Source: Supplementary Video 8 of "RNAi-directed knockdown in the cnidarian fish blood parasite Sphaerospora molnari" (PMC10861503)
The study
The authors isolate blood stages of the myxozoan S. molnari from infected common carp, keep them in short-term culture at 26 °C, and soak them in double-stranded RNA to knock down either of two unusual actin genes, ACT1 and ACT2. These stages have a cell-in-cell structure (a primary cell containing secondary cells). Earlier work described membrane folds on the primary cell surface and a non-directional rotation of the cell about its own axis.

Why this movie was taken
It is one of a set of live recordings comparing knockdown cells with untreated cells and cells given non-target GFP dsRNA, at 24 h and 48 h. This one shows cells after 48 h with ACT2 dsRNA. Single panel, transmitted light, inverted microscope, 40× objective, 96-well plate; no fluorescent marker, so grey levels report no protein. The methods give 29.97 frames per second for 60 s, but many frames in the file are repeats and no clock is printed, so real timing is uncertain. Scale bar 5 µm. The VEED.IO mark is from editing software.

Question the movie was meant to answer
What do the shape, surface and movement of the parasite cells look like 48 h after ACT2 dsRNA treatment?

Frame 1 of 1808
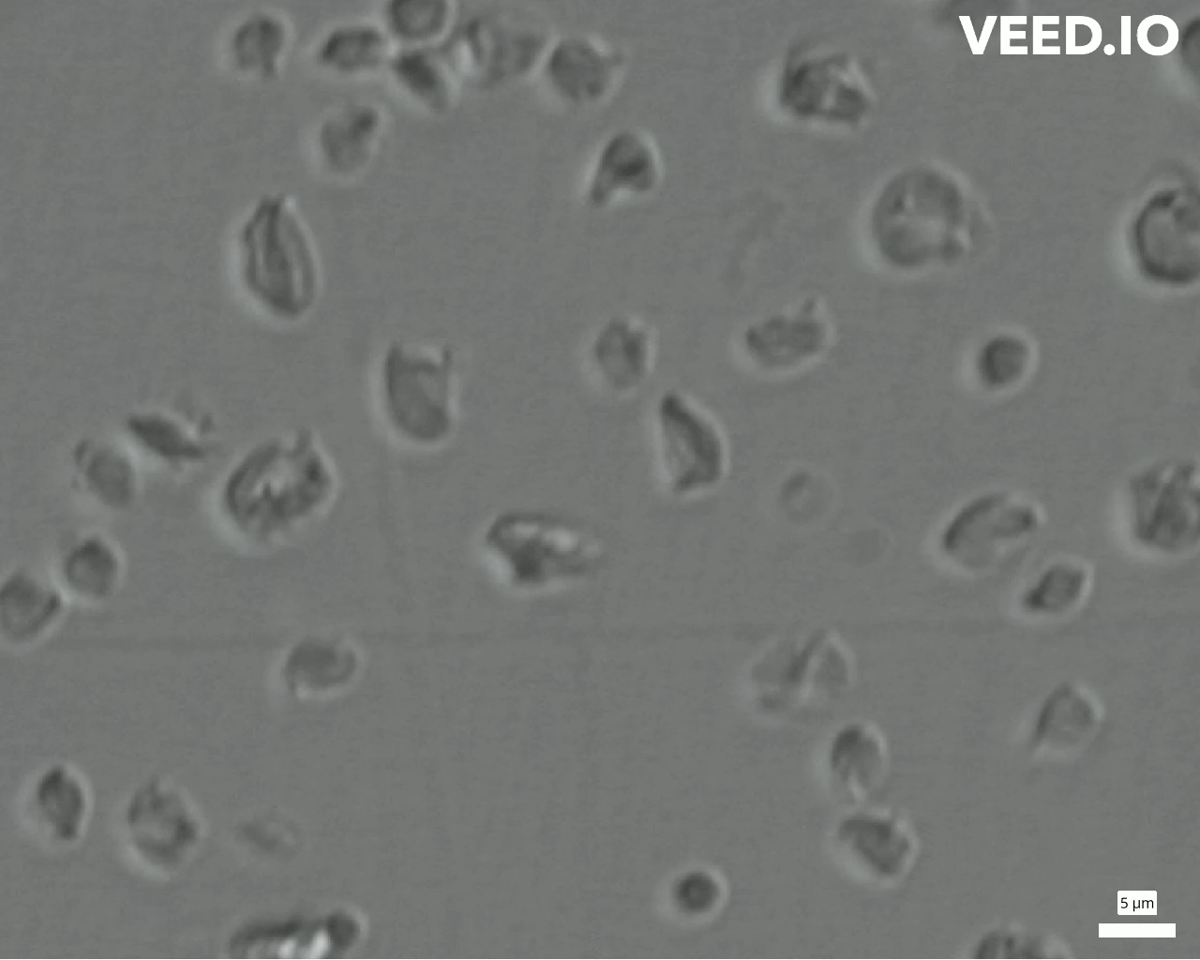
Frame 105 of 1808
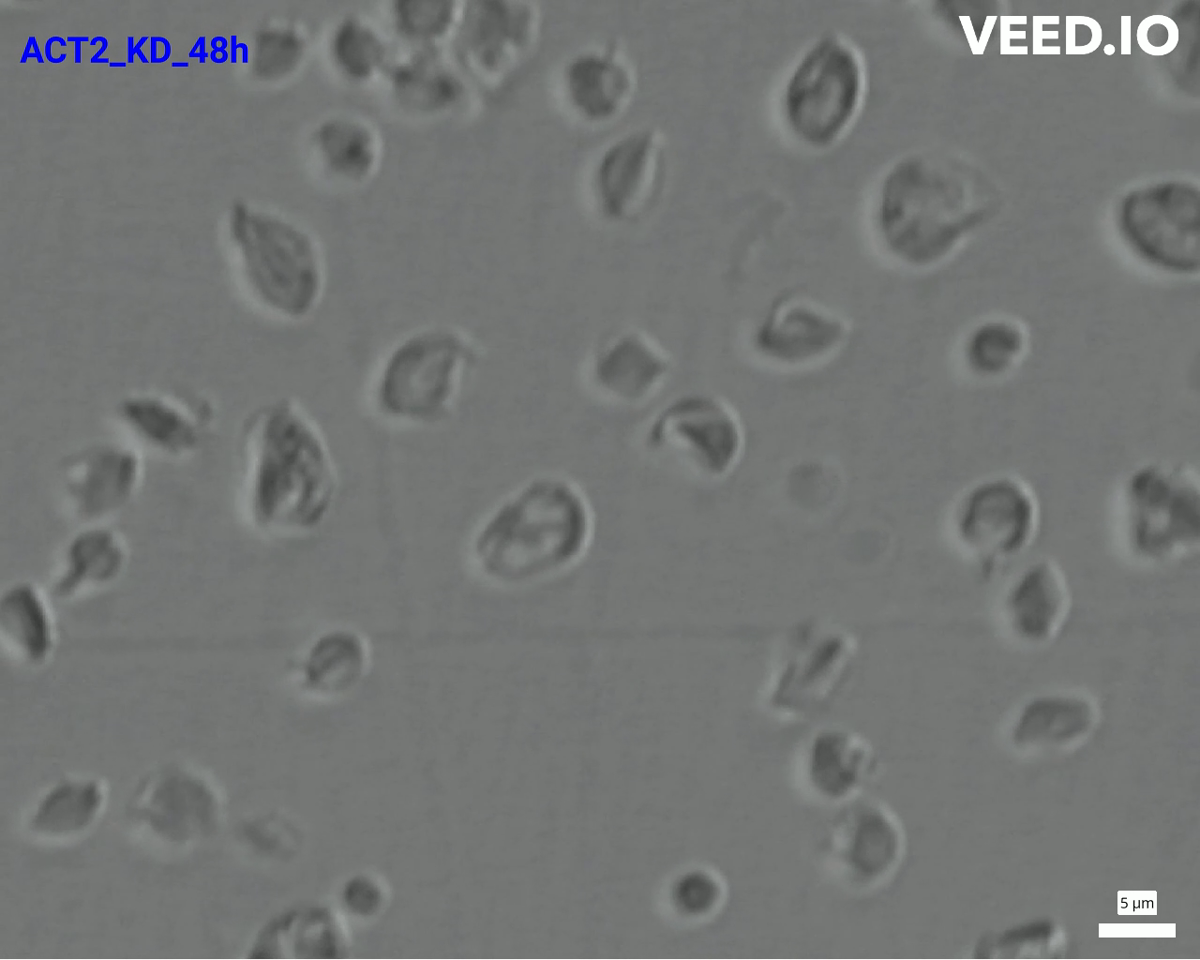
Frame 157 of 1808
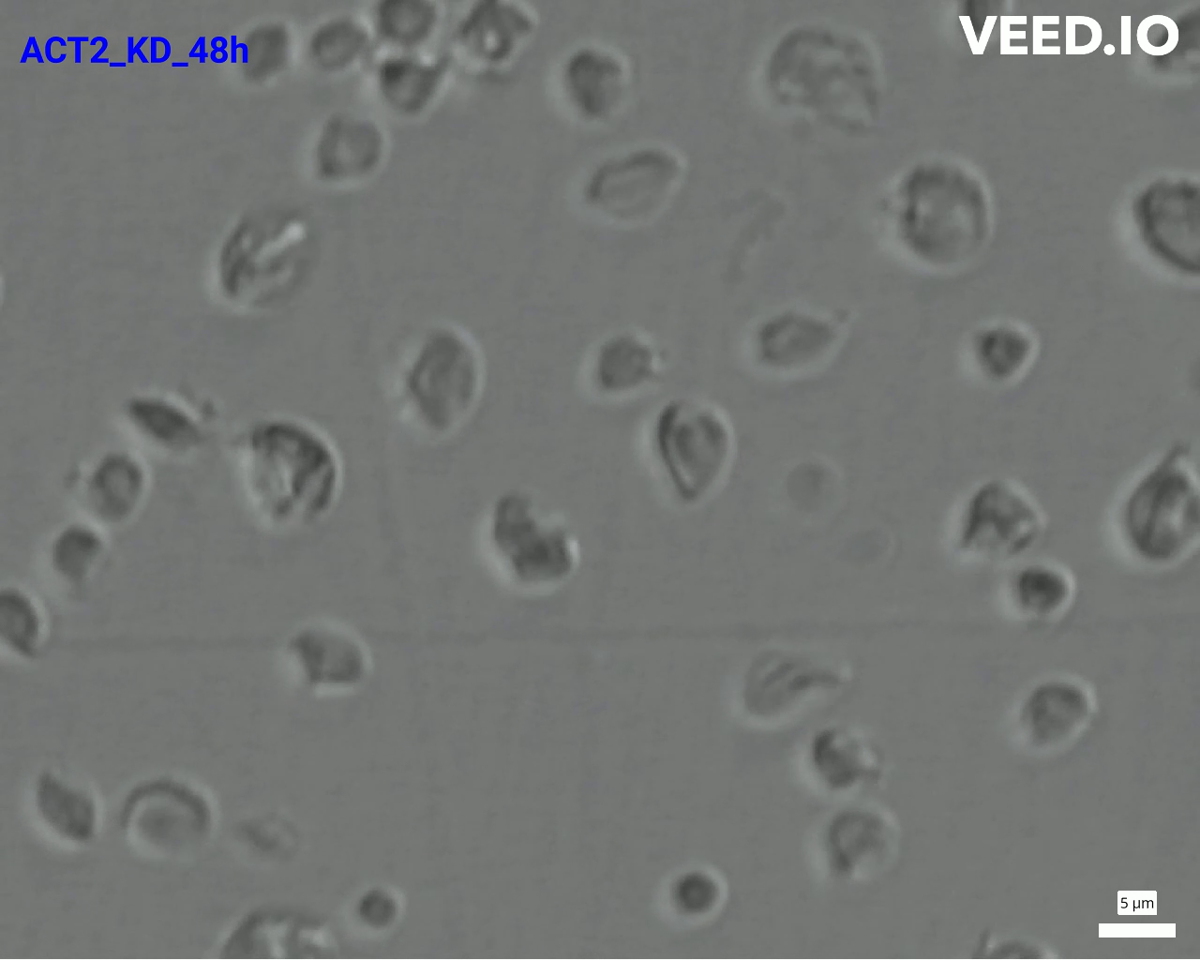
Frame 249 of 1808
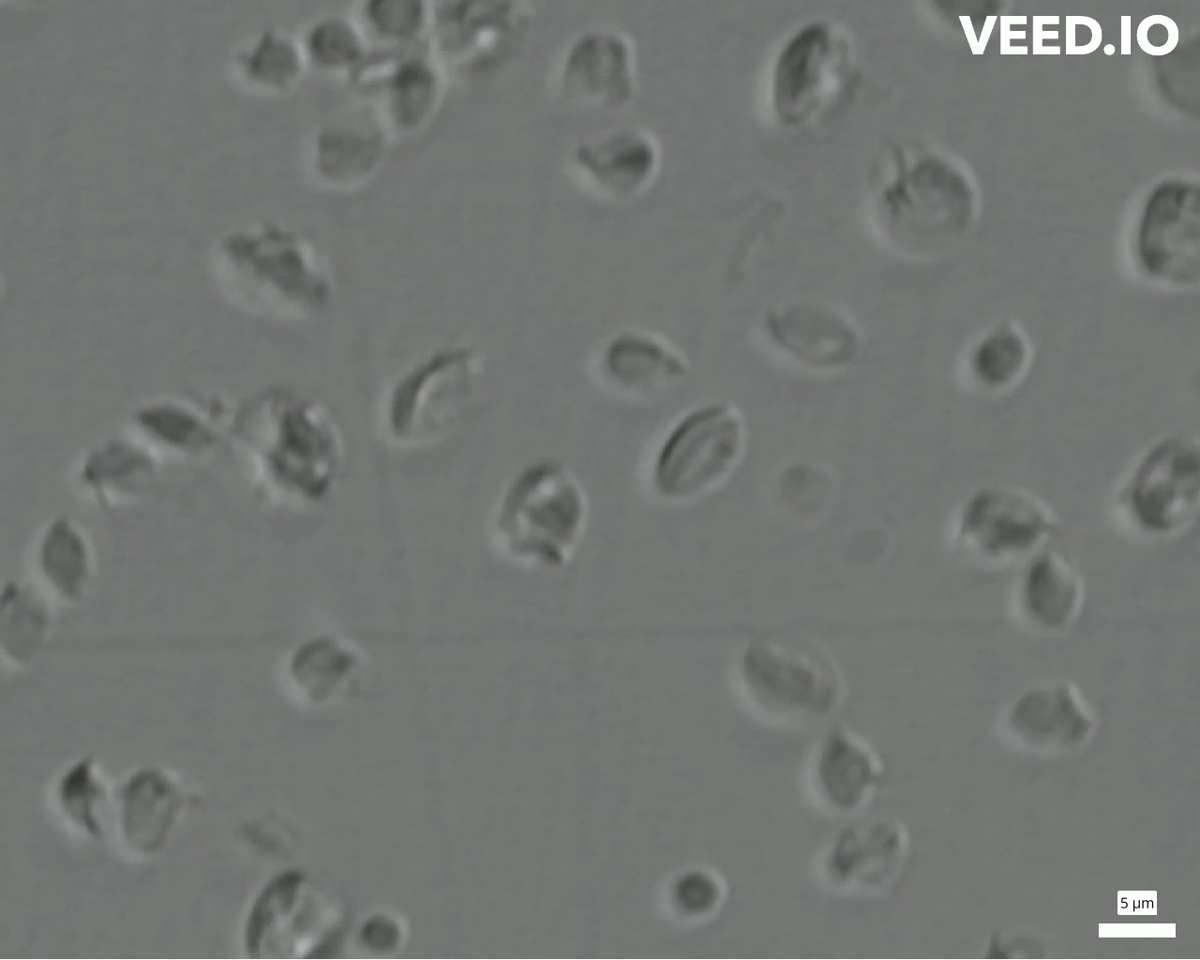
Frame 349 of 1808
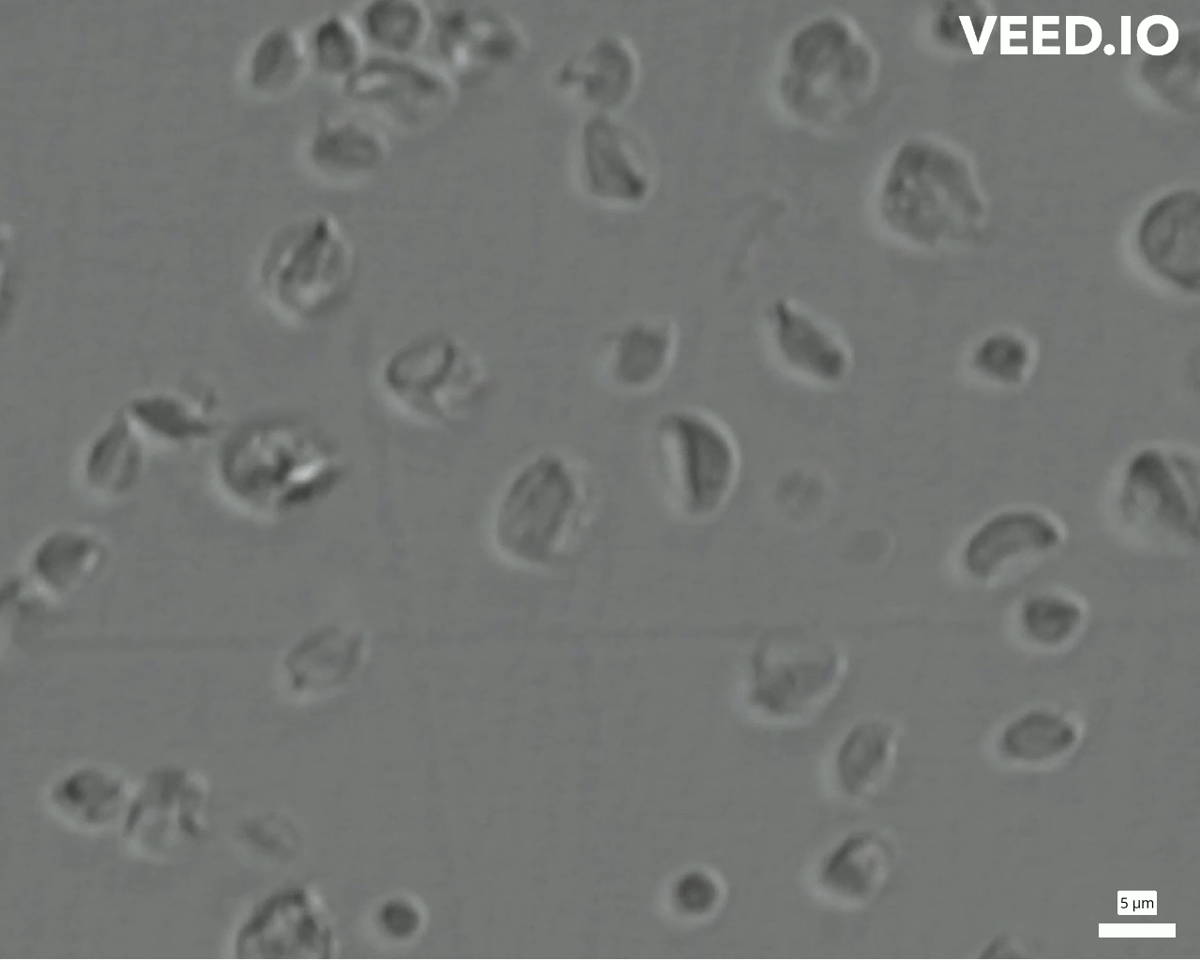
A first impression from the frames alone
An inert round body leaves the edge of a large primary cell that shows similar-sized bodies inside; possible released secondary cell. Seen: in the sheets I cannot separate the round body from the large cell at frame 1. By frames 104-155 it is distinct at the cell's margin. It then sits farther out at each long interval (frames 413, 1134, 1495, 1805), roughly 7 µm in total, mostly in one direction. The notes record inner round bodies of about 2.5-3 µm in the same large cell (frames 1293-1305 and 1649-1657), so the sizes match. The notes treat the shift as diffusion but do not ask where the body came from. Inference: it could be a secondary cell or other enclosed body released by the primary cell just before or at the start of recording. It could equally be a loose cell that was hidden under or behind the large one. Diffusion away from a neighbour that blocks the return would give a similar outward path.

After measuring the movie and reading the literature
A loose round body beside a parasite cell
A small inert ball next to a large fish-blood parasite already lies outside the cell, touching it on one side, when the film starts and then wanders away; no release is filmed, and what the ball is cannot be told.

What cannot be tested comes first: the movie has no nuclear or membrane stain and nothing before frame 1, so the body's identity and origin stay open. This is one event in one movie.

Blood stages of Sphaerospora molnari carry cells inside cells, so a round body leaving a large cell would be worth noting. The first reader saw a ball come away from the large folded cell at the lower edge and suggested a released secondary cell.

The ball is real and ends farther off. But at full resolution it already lies outside the large cell at frame 1, touching it on one side. An edge is found in 11 of 12 directions at frame 1 and, with a complete bright rim, in 12 of 12 by frame 13, about 0.4 s at nominal speed. No crossing, neck or tear is seen. The late separation at frames 104-155 came from reduced sheets.

The path is not one-way: it rises, falls back, hovers for hundreds of frames, then goes right. Some measurements go against simple diffusion. The first 400 frames are persistent (apparent D rising from 0.04 to 0.21 µm²/s with lag), and a net 8.3 µm is long for the measured overall mobility (P about 0.03 at D = 0.08). Stirring by the tumbling neighbour is likely but not shown; the push test was mixed.

Size does not decide. The free body is 2.1-2.4 µm; inner outlines at five frames are 1.9-3.4 µm, the clearest 3.4 µm.

A second, similar inert ball sits in the same field with no large cell near it, so 1 of 2 such bodies is beside a large cell. Small round bodies were noticed, uncounted, in 5 of 5 other movies opened (Videos 1, 2, 3, 6, 7; 4 independent fields), including untreated and GFP controls. They are no sign of an ACT2 effect. Small doublets of 2.4-4 µm are the commonest blood stage and the medium holds carp red-cell lysate, so ordinary candidates abound.

The nearest paper, PMC8833907, already reports large stages breaking up and liberating doublets during isolation. Since no release is filmed here, nothing new is left. The source paper's Figs 1-4 were all opened; Figs 3c and 4b show nuclei outside primary cells, uncommented in the passages read.

A by-product matters more: Video 3 (GFP 48 h) and Video 6 (untreated 24 h) are one recording, matching at 6 of 6 times (correlation 0.97-0.98), with different scale bars. At least one label must be wrong, and sizes in µm are uncertain by about 1.4-fold.

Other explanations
(1) Released from this cell BEFORE frame 1. For: contact at frame 1; early persistent outward motion; inner outlines of 1.9-3.4 µm include its size; large stages are reported to break up and liberate doublets in isolation columns. Against: no visible wound, and the large cell keeps tumbling with inner outlines to frame 1805; no folds seen on the body. About 15%, untestable here.
(2) Release DURING frames 1-13. For: the contact side is unresolved at frames 1-9. Against: the body lies outside the outline already at frame 1. Under 5%.
(3) Body partly under or over the large cell before filming: possible, and the same as 'loose body' for the filmed part.
(4) Dead or arrested small parasite stage. For: 48 h culture; the paper reports rapid cell death at 62 h. Untested.
(5) Host remnant such as an erythrocyte nucleus or ghost. For: carp red-cell lysate in the medium. Untested.
(6) Stage drift: rejected; the second body moves at most about 4 px while this one moves over 120 px.
(7) ACT2 effect: not supported; small round bodies also occur in controls, but no counts were made.

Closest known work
PMC8833907 (opened, passages), the nearest: large S. molnari stages 'break up and release small cell doublets' in PBS columns; doublets 2.4-4 µm. Same: species, size class, large stages giving small ones. Differs: inferred from cell counts after column stress, not filmed; doublets rather than a bare inner cell. Nothing new is left from this movie, because no release is filmed.
PMC6501462 (opened, passages): blood stages predominantly bicellular, 17% larger; small free stages are the normal majority. Fixed smears.
PMC5159882 (opened, passages): tumbling by membrane folds; no release in the passages read.
PMC3292617 (title and opening of abstract only): Ceratomyxa puntazzi motility and budding; a lead, other species.

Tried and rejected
Drift by phase correlation on debris and plate scratch failed at later times (cells entering the boxes); the stationary second body was used instead. Adjacent kept frames all differ, so no exact repeats at every-4th sampling, but real timing stays uncertain, and D values depend on it. Correlation with large-cell steps about 0, from a crude mask of a cell partly out of frame. The frame-49 edge profile and the frame-101 neighbourhood used misplaced or rough centres; frame 49 is ignored. Small round bodies were not counted in any movie.

